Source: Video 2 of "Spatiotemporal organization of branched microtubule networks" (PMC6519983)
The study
The authors use Xenopus laevis egg extract (cell-free cytoplasm) to study how new microtubules nucleate from existing ones, combining TIRF microscopy, automated tracking and stochastic modelling.

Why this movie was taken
It illustrates the image-analysis pipeline on one network. Branching is induced with RanQ69L (10 µM in the standard assay); vanadate is added to stop motor-driven sliding. EB1-mCherry (green) marks growing microtubule plus-ends; Cy5-tubulin (red) marks microtubules. Panels, top to bottom: raw merge (left; the right panel is black with the scale bar); EB1 channel and tubulin channel; EB1 after a temporal median filter that keeps moving particles, and background-corrected tubulin; EB1 tracks from uTrack (left) and final tracks after gaps are merged using tubulin signal and track geometry (right), both overlaid as coloured lines on grey EB1 images. Printed clock 0 to 286 s; frames 2 s apart. Scale bar 10 µm.

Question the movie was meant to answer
When and where do microtubules appear and grow in the network, and how do tracks from EB1 alone compare with the merged tracks?

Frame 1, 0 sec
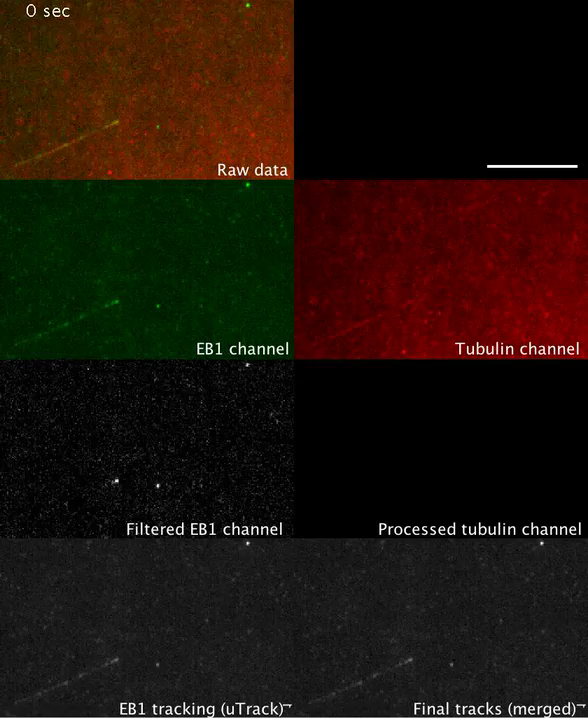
The extract is at the stage before a network: a single mother microtubule, about 12 µm long, lies in a pool of soluble tubulin that gives the diffuse Cy5 haze. EB1 binds the recently added, GTP-like lattice, so the bright EB1 spot at one end identifies the plus-end and the direction of growth. Weaker EB1 also lines the rest of the filament.

From other work, RanGTP, mimicked here by GTP-locked RanQ69L, frees TPX2 from importins. TPX2 and augmin then bring the γ-tubulin ring complex to the side of an existing microtubule, where it nucleates a daughter at a shallow angle and with the same polarity. Each daughter can serve as a template, so nucleation can feed on itself. Vanadate blocks the motors, so filaments should stay where they form and position can be read as origin.

No branch is visible yet. The temporal filter keeps the mother's tip, while two isolated EB1 spots away from it could be ends of very short microtubules or EB1 aggregates; only growth will decide. The processed tubulin panel is empty and no tracks are drawn. The test is where along the mother, and when, new plus-ends appear, and whether gap merging keeps one microtubule from being counted as several.

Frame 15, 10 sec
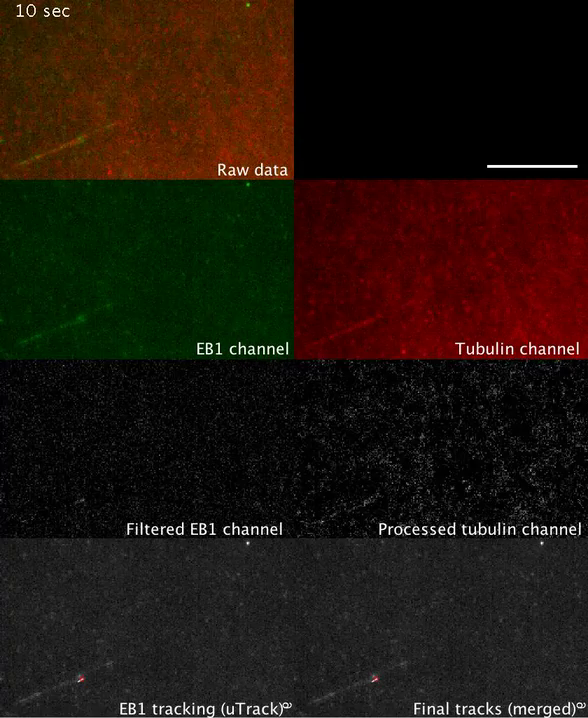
A second growing plus-end appears partway along the mother, about 6 µm behind her tip. An EB1 spot there at 2 s stands about 1.5 µm nearer the mother's plus-end by 10 s. That is roughly 10 µm/min, a plausible polymerization rate in extract. It follows the mother's axis toward her plus-end, as expected of a daughter with the same polarity. This is a candidate first branch, but with no visible divergence it could still be a separate microtubule lying along the mother.

The mother's own tip barely advances and its bright EB1 is gone by 6 s, while fainter EB1 still reaches close to the old end. She has probably paused, losing her GTP-like cap, though a tip tilting out of the TIRF field would also dim.

The isolated spots near the mother come and go without growing and the one farther off stays fixed, so none behaves like a growing end. Only the new plus-end is tracked, from 8 s, identically in both panels; merging has had no gap to bridge.

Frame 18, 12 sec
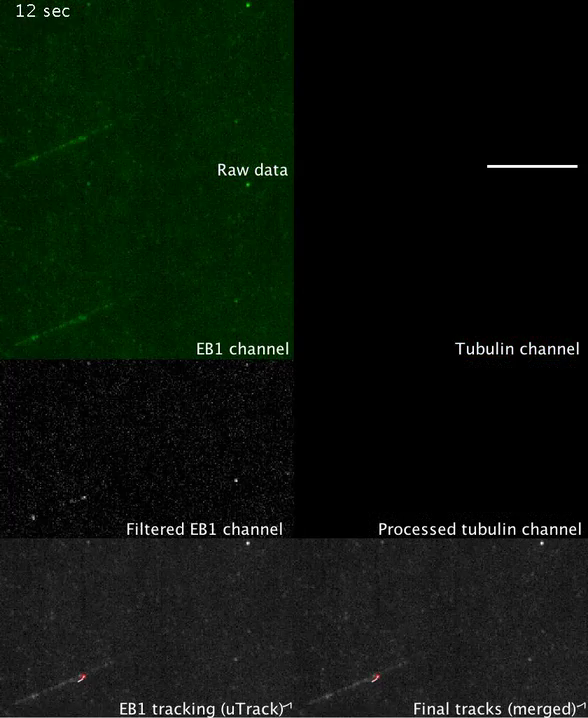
The new plus-end keeps elongating. Its EB1 spot advances another 0.3 µm or so in 2 s, consistent with the earlier rate given the localization error. It still runs toward the mother's plus-end, so continued growth from the same site strengthens the case for a real microtubule. Its short track bends slightly off the mother's axis, but by too little to prove branching.

A second EB1 spot appears on the mother about 6 µm behind this growing end, toward her minus-end. It could be a newly nucleated plus-end, since any stretch of lattice can presumably serve as template, or just fluctuating lattice EB1. Another spot appears far from any filament. Neither has shown growth or been tracked.

The mother's own end has not visibly advanced, which fits a pause. She has not depolymerized: EB1 still lines her length, and the blank tubulin panels are a missing tubulin exposure. Raw and merged tracks remain identical, with no gap to join.

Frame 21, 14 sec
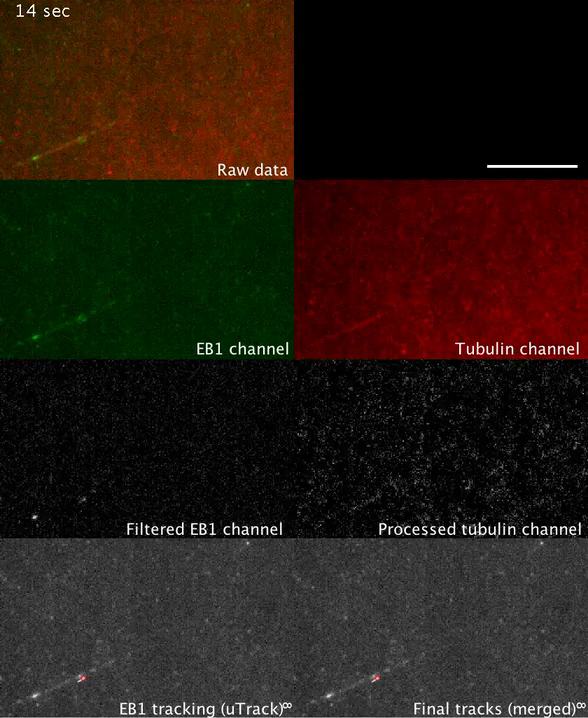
A second plus-end is probably assembling on the mother, about 5-6 µm toward her minus-end from the first. The EB1 spot seen there at 12 s persists and brightens, so a passing fluctuation in lattice EB1 is less likely. It has moved only about 0.2 µm, within localization error, and has no track, so it could still be EB1 gathering at a fixed site.

The earlier candidate daughter does not advance in this interval, and its EB1 dims in the filtered panel. Its end may have paused briefly as its GTP-like cap shrank, but one 2 s step cannot separate that from noise.

The tubulin exposure returns, confirming polymer along the mother. Cy5-tubulin is clearest up to about the first daughter's tip and faint beyond it, as expected if two microtubules overlap there, though the haze makes this only suggestive.

The distant EB1 spot has vanished without growing, so free nucleation is not supported there. Raw and merged tracks still match.

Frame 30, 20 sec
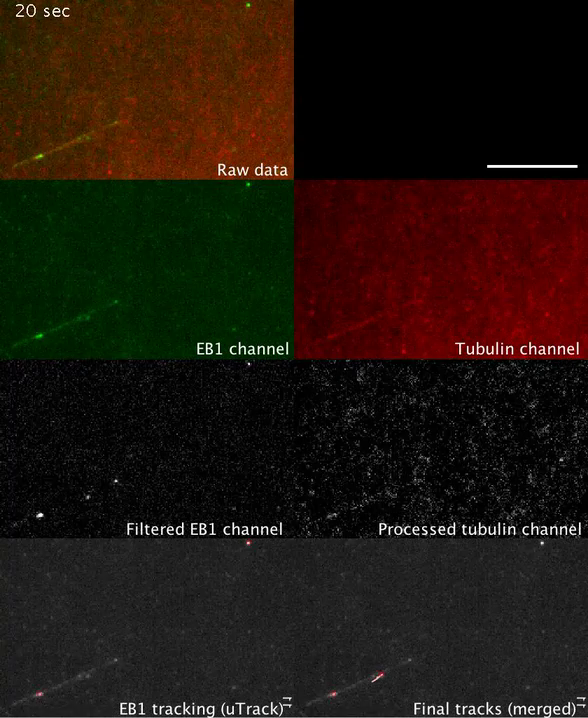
The second plus-end on the mother is now clearly growing. Its EB1 spot has brightened and moved about 0.65 µm in 6 s (6-7 µm/min) toward her plus-end, so EB1 gathering at a fixed site no longer explains it. This makes it a likely second same-polarity daughter, although an angle is still not resolved. Cy5-tubulin looks locally denser there, faintly consistent with overlapping polymer.

The first daughter's stall was brief. It advances roughly 0.5 µm, all of it by 18 s, then it stops and its EB1 weakens, perhaps as its GTP-like cap thins.

The mother's own tip regains EB1 at 18-20 s with hardly any advance, probably rebuilding a cap after her pause; moving back into the TIRF field is an alternative.

The track sets now diverge. uTrack drops the dim first daughter and accepts the stationary distant spot, whereas the merged set retains the daughter and excludes that spot. Both now follow the second daughter.

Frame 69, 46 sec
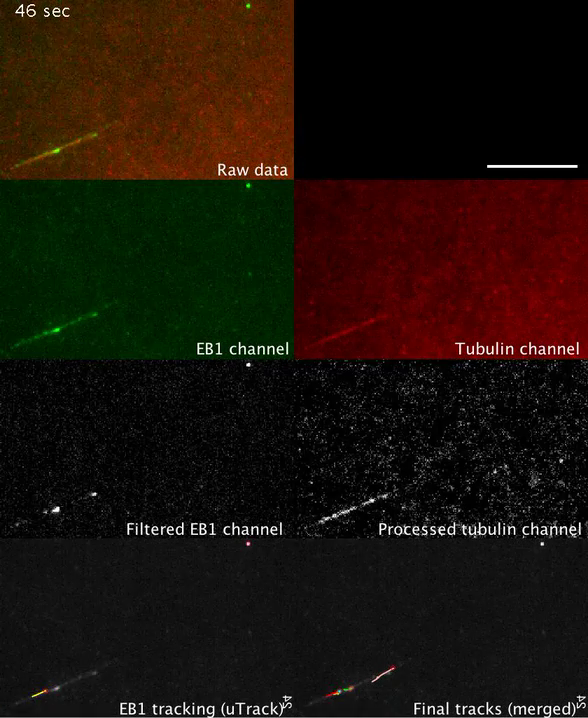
The network is still multiplying, and the first daughter now parts visibly from the mother. At 22-24 s her EB1 tip brightens about 0.5 µm to one side of the mother's axis, about 9 µm from the mother's minus-end, and it stays 0.3-0.4 µm off afterwards. She started on the axis, so this is probably a first branch at a very shallow angle, although no separate tubulin arm is resolved. She advances until about 32 s, then stalls or slightly retreats.

Near the second daughter's origin, toward the mother's minus-end, EB1 spots keep appearing behind the leading one and moving toward her plus-end. At 46 s a bright end has a dimmer, tracked one about 1 µm behind it. The lead spot covers about 1.4 µm from 36 to 46 s (about 8 µm/min), but it may be a later daughter rather than the second, whose EB1 becomes hard to follow near 32 s. Repeated nucleation from one region would fit branching, although EB1 regained by stalled ends could look similar.

Cy5-tubulin fades beyond the first daughter's end, supporting overlapping polymer. The mother's tip loses its EB1 again, probably a renewed pause.

Merged tracks retain the first daughter and several segments near the newer ends; uTrack draws only the trailing end there and still accepts the fixed distant spot.

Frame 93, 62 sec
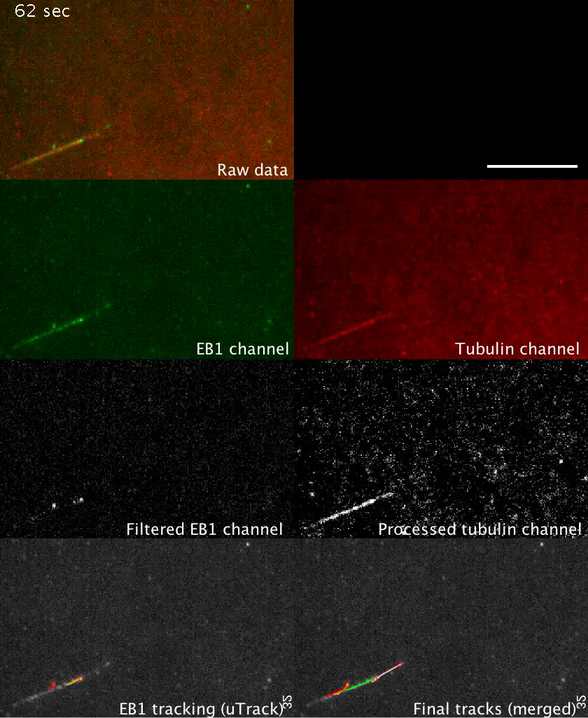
The network now shows a divergence on the mother's other side, steeper than the first daughter's. Behind the leading daughter, an EB1-marked plus-end that moved close to the bundle axis until about 58 s stands 0.3-0.5 µm to one side of it at 62 s, and its short track climbs away at a clear angle. This is what side nucleation by γ-tubulin ring complex would produce, although so short a path leaves the angle uncertain and a flexing end remains possible.

The leading daughter grows steadily, covering about 2.9 µm in 16 s (about 11 µm/min) along the mother toward her plus-end, while processed Cy5-tubulin along the bundle strengthens, consistent with added polymer.

The first daughter's EB1 spot is gone from its 46 s position. The merged track assumes that she has grown on to a weak spot near the mother's old end. That spot lies on the mother's axis, unlike the first daughter's tip, and EB1 flickers exactly at the mother's old tip at 56-58 s, so the mother's own end or lattice explains it better.

uTrack loses the leading daughter around 48-50 s and then restarts it; merging keeps it as one microtubule. The fixed distant spot fades by 62 s without ever growing, probably an EB1 aggregate.

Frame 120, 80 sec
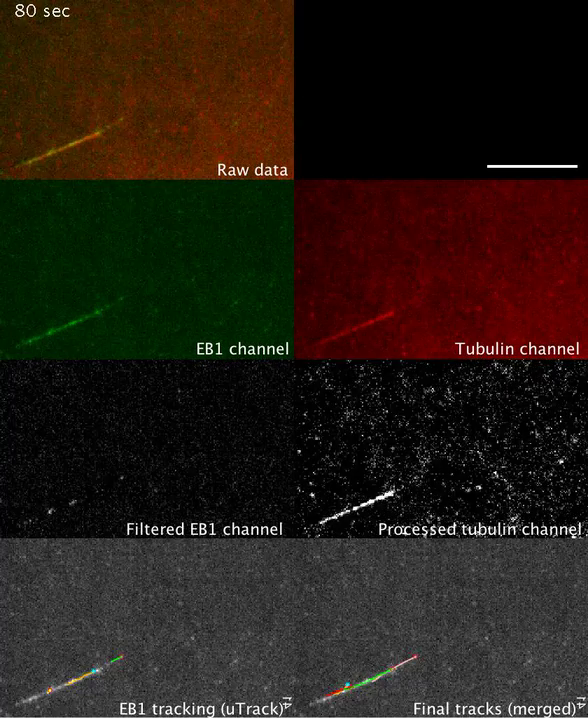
The bundle's leading daughter elongates and then nearly stops. It grows about 1.6 µm by 72 s (roughly 10 µm/min), and Cy5-tubulin fills in along the stretch it crossed, which supports added polymer. From 72 to 80 s it gains only about 0.2 µm and its EB1 flickers, dim at 74 s, partly back at 76 s and nearly gone at 80 s, probably because slower tubulin addition lets its GTP-like cap thin.

The mother's own plus-end is probably waking from its pause. Strong EB1 returns at 64 s exactly where her tip stood at the start, on her axis, then the end creeps about 0.6 µm by 80 s, with EB1 bright again at 76 s. Growth of the first daughter would need a jump of more than 1 µm in 2 s from the weak spot at 62 s, far faster than any end here. Merging still assigns the signal to that daughter, while uTrack starts a new track.

The side branch I proposed at 62 s is less secure. Its off-axis EB1 is gone at 64 s and at most faintly present at 66-68 s, without further growth. The final tracks keep its endpoint, but a flexing end or brief EB1 binding fits as well as a stalled branch.

By 80 s, EB1 is back on the axis near the earlier origin region, a possible new end not yet shown to grow.

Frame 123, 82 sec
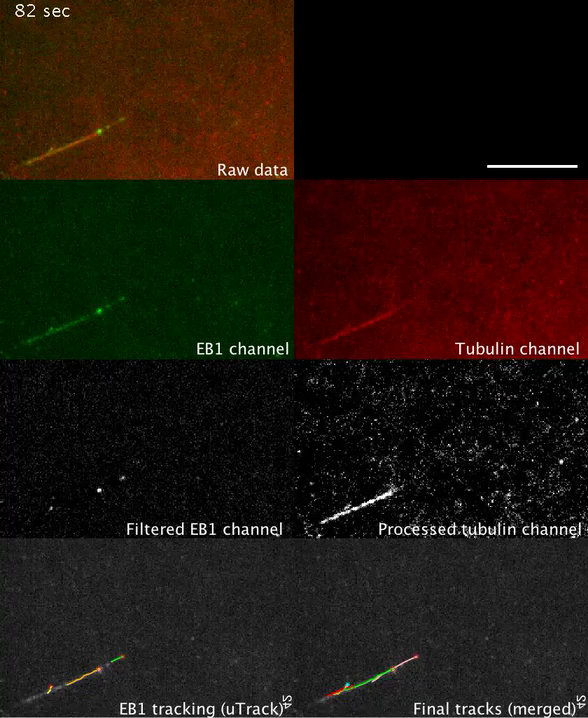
A short side branch is again plausible near the earlier origin region. The plus-end that reappeared there at 80 s moves about 0.3 µm and now stands roughly 0.3 µm off the bundle axis, heading toward the endpoint reached at 62 s. Processed Cy5-tubulin shows a slight bulge at the same place, which EB1 binding alone would not produce. This partly restores the branch I downgraded at 80 s: a stalled daughter may be regrowing, or γ-tubulin ring complex may have nucleated another nearby. The step is close to localization error, so a flexing end remains possible.

The leading daughter regains strong EB1 at its tip, probably because faster tubulin addition has rebuilt its GTP-like cap. Its apparent advance is at most about 0.5 µm. The most distal end holds EB1 without measurable growth.

Another EB1 spot midway along the bundle at 80 s is gone, so it was probably a lattice fluctuation. uTrack draws the off-axis end as a short, steep new track, while the merged set places it beside the earlier branch path.

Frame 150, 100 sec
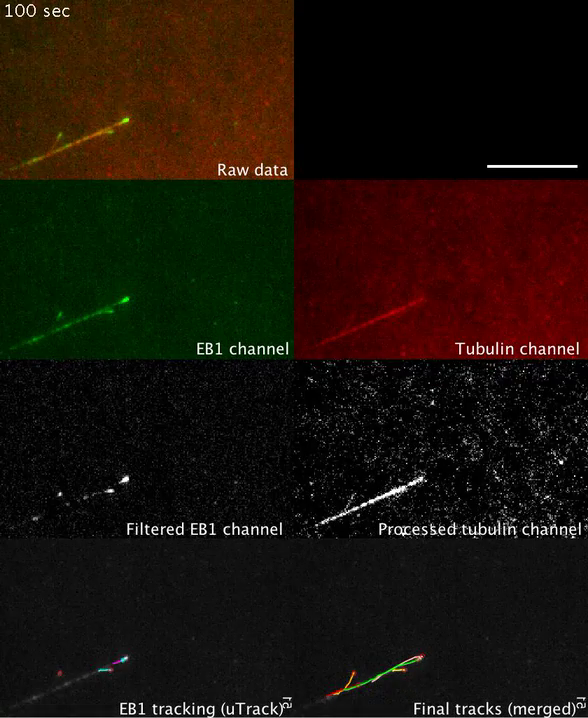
The network has now made a convincing branch. Cy5-tubulin forms a thin arm joining the mother to an EB1-marked end that stands about 1.4 µm from the bundle by 100 s. The arm leans toward her plus-end, as expected of γ-tubulin ring complex on her side, so a flexing end or brief EB1 binding, which I raised at 80 s, is no longer likely. The arm has mostly lengthened by 88-90 s; its outer end then gains only about 0.4 µm by 100 s. From 88 to 94 s a second EB1 spot sits about 0.8 µm behind that end, either another plus-end on the same arm or lattice EB1 behind a stalled tip.

A second probable branch appears near the distal end on the opposite side: an EB1-marked end, distinct by 90 s, advances about 1.3 µm by 100 s (roughly 8 µm/min) while diverging slightly. It starts on recently assembled lattice, so a daughter may already be the template, though the overlapping mother could be instead.

The leading daughter resumes fast growth (10-11 µm/min) and reaches the mother's old tip by about 100 s, explaining the brighter EB1 there. uTrack breaks the side branch into a new fragment; merging preserves it and separates the distal ends.

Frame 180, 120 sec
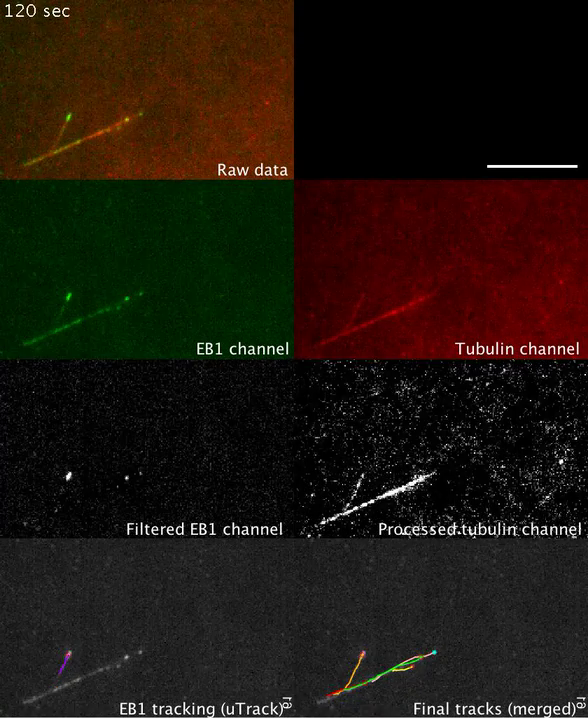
The network is mainly extending the branches it already has, and its plus-ends have fallen out of step. The side branch grows steadily: its EB1 tip moves about 2.2 µm in 20 s (6-7 µm/min), ending nearly 3 µm from the bundle. Cy5-tubulin now fills the arm back to the mother, confirming a true branch. Its angle, about 40°, is fairly steep.

The most distal end, now that of the leading daughter, gains about 1.8 µm by 114 s, then stalls. Its EB1 is almost gone at 116 s and only weakly back at 120 s, probably because its GTP-like cap thinned. The opposite-side branch advances about 1.4 µm by 112 s before its EB1 also fades, without a separate tubulin arm, so it remains only probable.

From about 106 s a faint EB1 spot appears on the mother at the base of the side branch and creeps about 0.5 µm toward her plus-end. It could be a slow new daughter on older lattice, though lattice EB1 fluctuates enough to leave this open.

By 120 s uTrack follows only the side branch, from its later growth; merging keeps its whole path and the stalled ends.

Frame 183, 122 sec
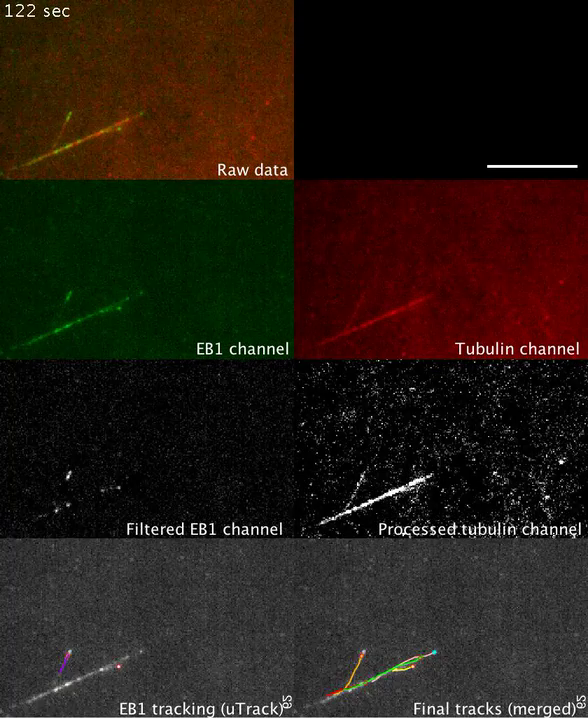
The opposite-side branch regains an EB1-marked plus-end, so its microtubule had probably paused rather than disappeared. The spot returns about 0.5 µm off the bundle axis, almost exactly where its merged path had stopped. This strengthens the case for a real second branch, though it still lacks a separate tubulin arm. uTrack treats the end as new, while merging had kept its earlier path.

The side branch tip shows no measurable advance as its EB1 dims, perhaps as its GTP-like cap thins. EB1 foci brighten on the mother around the branch point; they could be newly nucleated plus-ends or lattice fluctuation. The one at the base continues the slow creep seen since about 106 s, while another, about 1.5 µm farther along, is new and has not yet moved. The most distal end stays put.

Faint EB1-lined lattice again reaches close to the mother's minus-end, so she shows no sign of shortening there. A small focus shift could explain both its clearer signal and the fainter side arm.

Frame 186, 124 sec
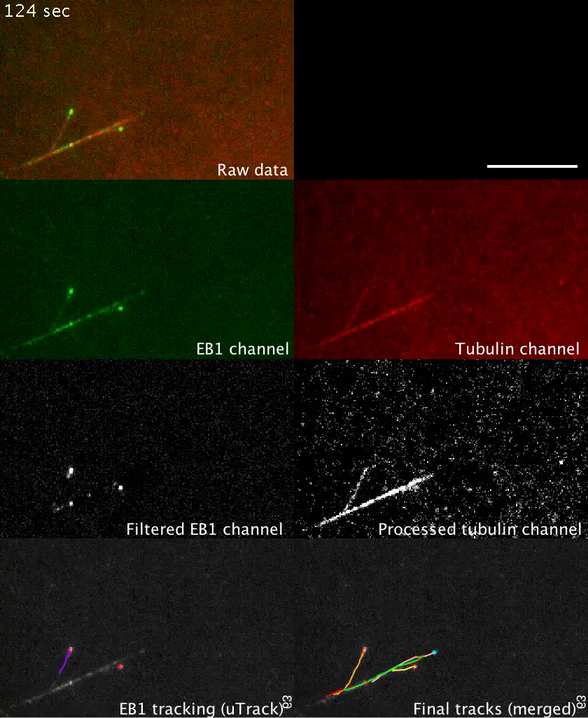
Three plus-ends now carry strong, compact EB1, and one of them is probably a new microtubule growing along the mother. About 2 µm past the branch point, toward her plus-end, one of the EB1 foci seen at 122 s brightens and shifts roughly 0.4 µm in the plus direction. That favours a growing daughter over lattice fluctuation, but one step near localization error cannot settle it. If real, the mother is still nucleating behind her established branches.

The side branch resumes visible growth, and Cy5-tubulin again fills the arm back to the mother. Its tip now stands about 0.7 µm beyond its 120 s position, an ordinary 10 µm/min over 4 s but too far for a single 2 s step, so it probably kept growing while dim at 122 s. The opposite-side end regains bright EB1 with hardly any advance, as if its GTP-like cap were rebuilding first. Because separate ends sharpen together, better focus may explain part of the brightening, and the loss of EB1 I read as cap thinning at 122 s may have been partly defocus.

The most distal end stays stalled and weak. uTrack follows both off-axis ends but draws no track at the new focus.

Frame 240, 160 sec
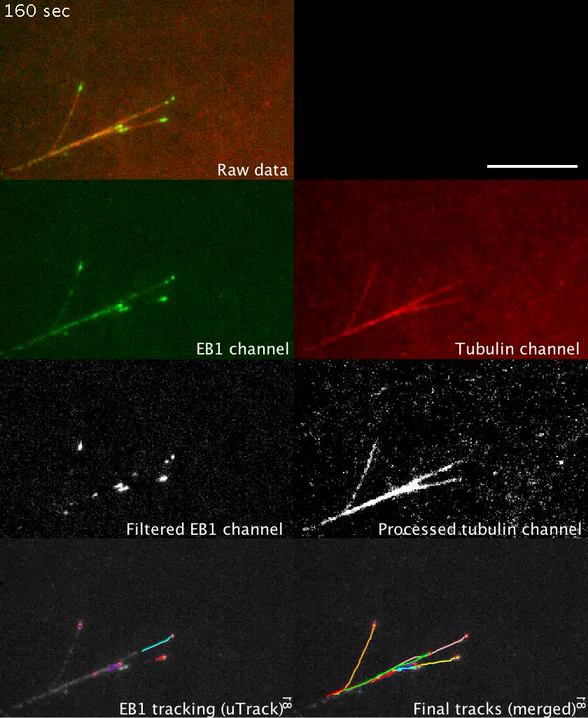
The opposite-side daughter is now a confirmed branch, and the network starts nucleating again on its oldest lattice. The daughter's tip advances about 5 µm, faster before 142 s (roughly 10 µm/min) than after (6-7 µm/min), and Cy5-tubulin forms a separate arm behind it, diverging by only about 15° from the distal arm. The steep first branch gains about 1.7 µm by 136 s, nearly pauses with weak EB1 until 154 s, then grows on, a stall that leaves its tubulin intact.

Near the base of the steep branch a new EB1-marked end appears at 144 s and moves about 1.9 µm toward the mother's plus-end by 160 s (7 µm/min), ending about 0.6 µm to the far side of the bundle. Another, closer to her minus-end, appears around 146 s and creeps up to about 0.7 µm. Both look like daughters on old lattice, though a returning cap could mimic them.

The 124 s focus grows on to about 134 s (some 8 µm/min) before merging into the crowd, so it was a real plus-end; from 144 s further bright ends advance towards the fork. The most distal end stays stalled until about 136 s, then gains nearly 4 µm by 160 s (9-10 µm/min), probably on a rebuilt cap.

uTrack fragments these paths and picks up the old-lattice ends by 148-154 s; merging preserves the stalled and branching histories.

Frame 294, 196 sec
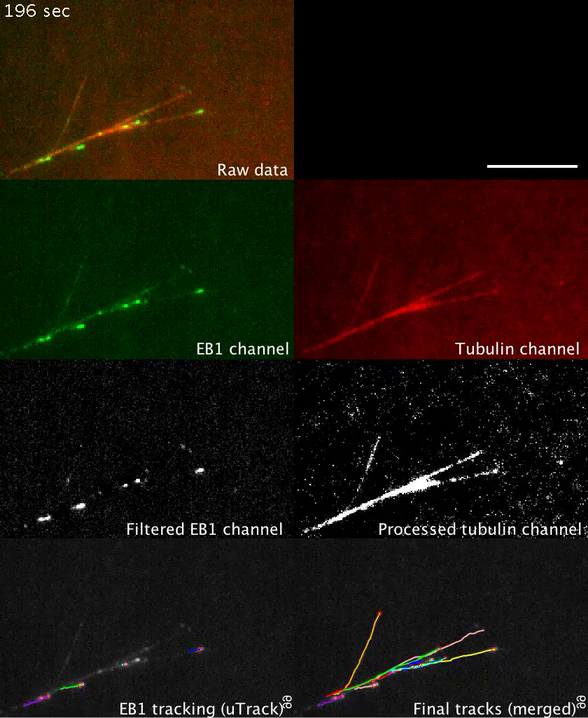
The network now pairs growth of young ends on old lattice with what is probably its first catastrophe. The end near the mother's minus-end becomes bright around 170-172 s and moves about 2.5 µm toward her plus-end by 196 s (6 µm/min); by 192 s a second end trails it by about 0.6 µm. Past the first side branch, an end that appears at 178 s covers about 2.7 µm (9 µm/min) and stands about 0.5 µm off the bundle, a likely shallow branch without a resolved tubulin arm. Old lattice has had longer to load branching factors such as TPX2, which may favour nucleation there.

The first side branch grows about 3.5 µm by 190 s, then its tip EB1 disappears, and its Cy5-tubulin, which had reached nearly to the tip, ends about 2 µm shorter at 196 s while the rest of the arm persists. Cap loss followed by rapid depolymerization fits, though tilting out of the TIRF field could also explain it. Merging misses its last 2 µm of growth.

The opposite-side branch gains about 4 µm (7 µm/min), while the most distal arm gains 2 µm and stalls with weak EB1.

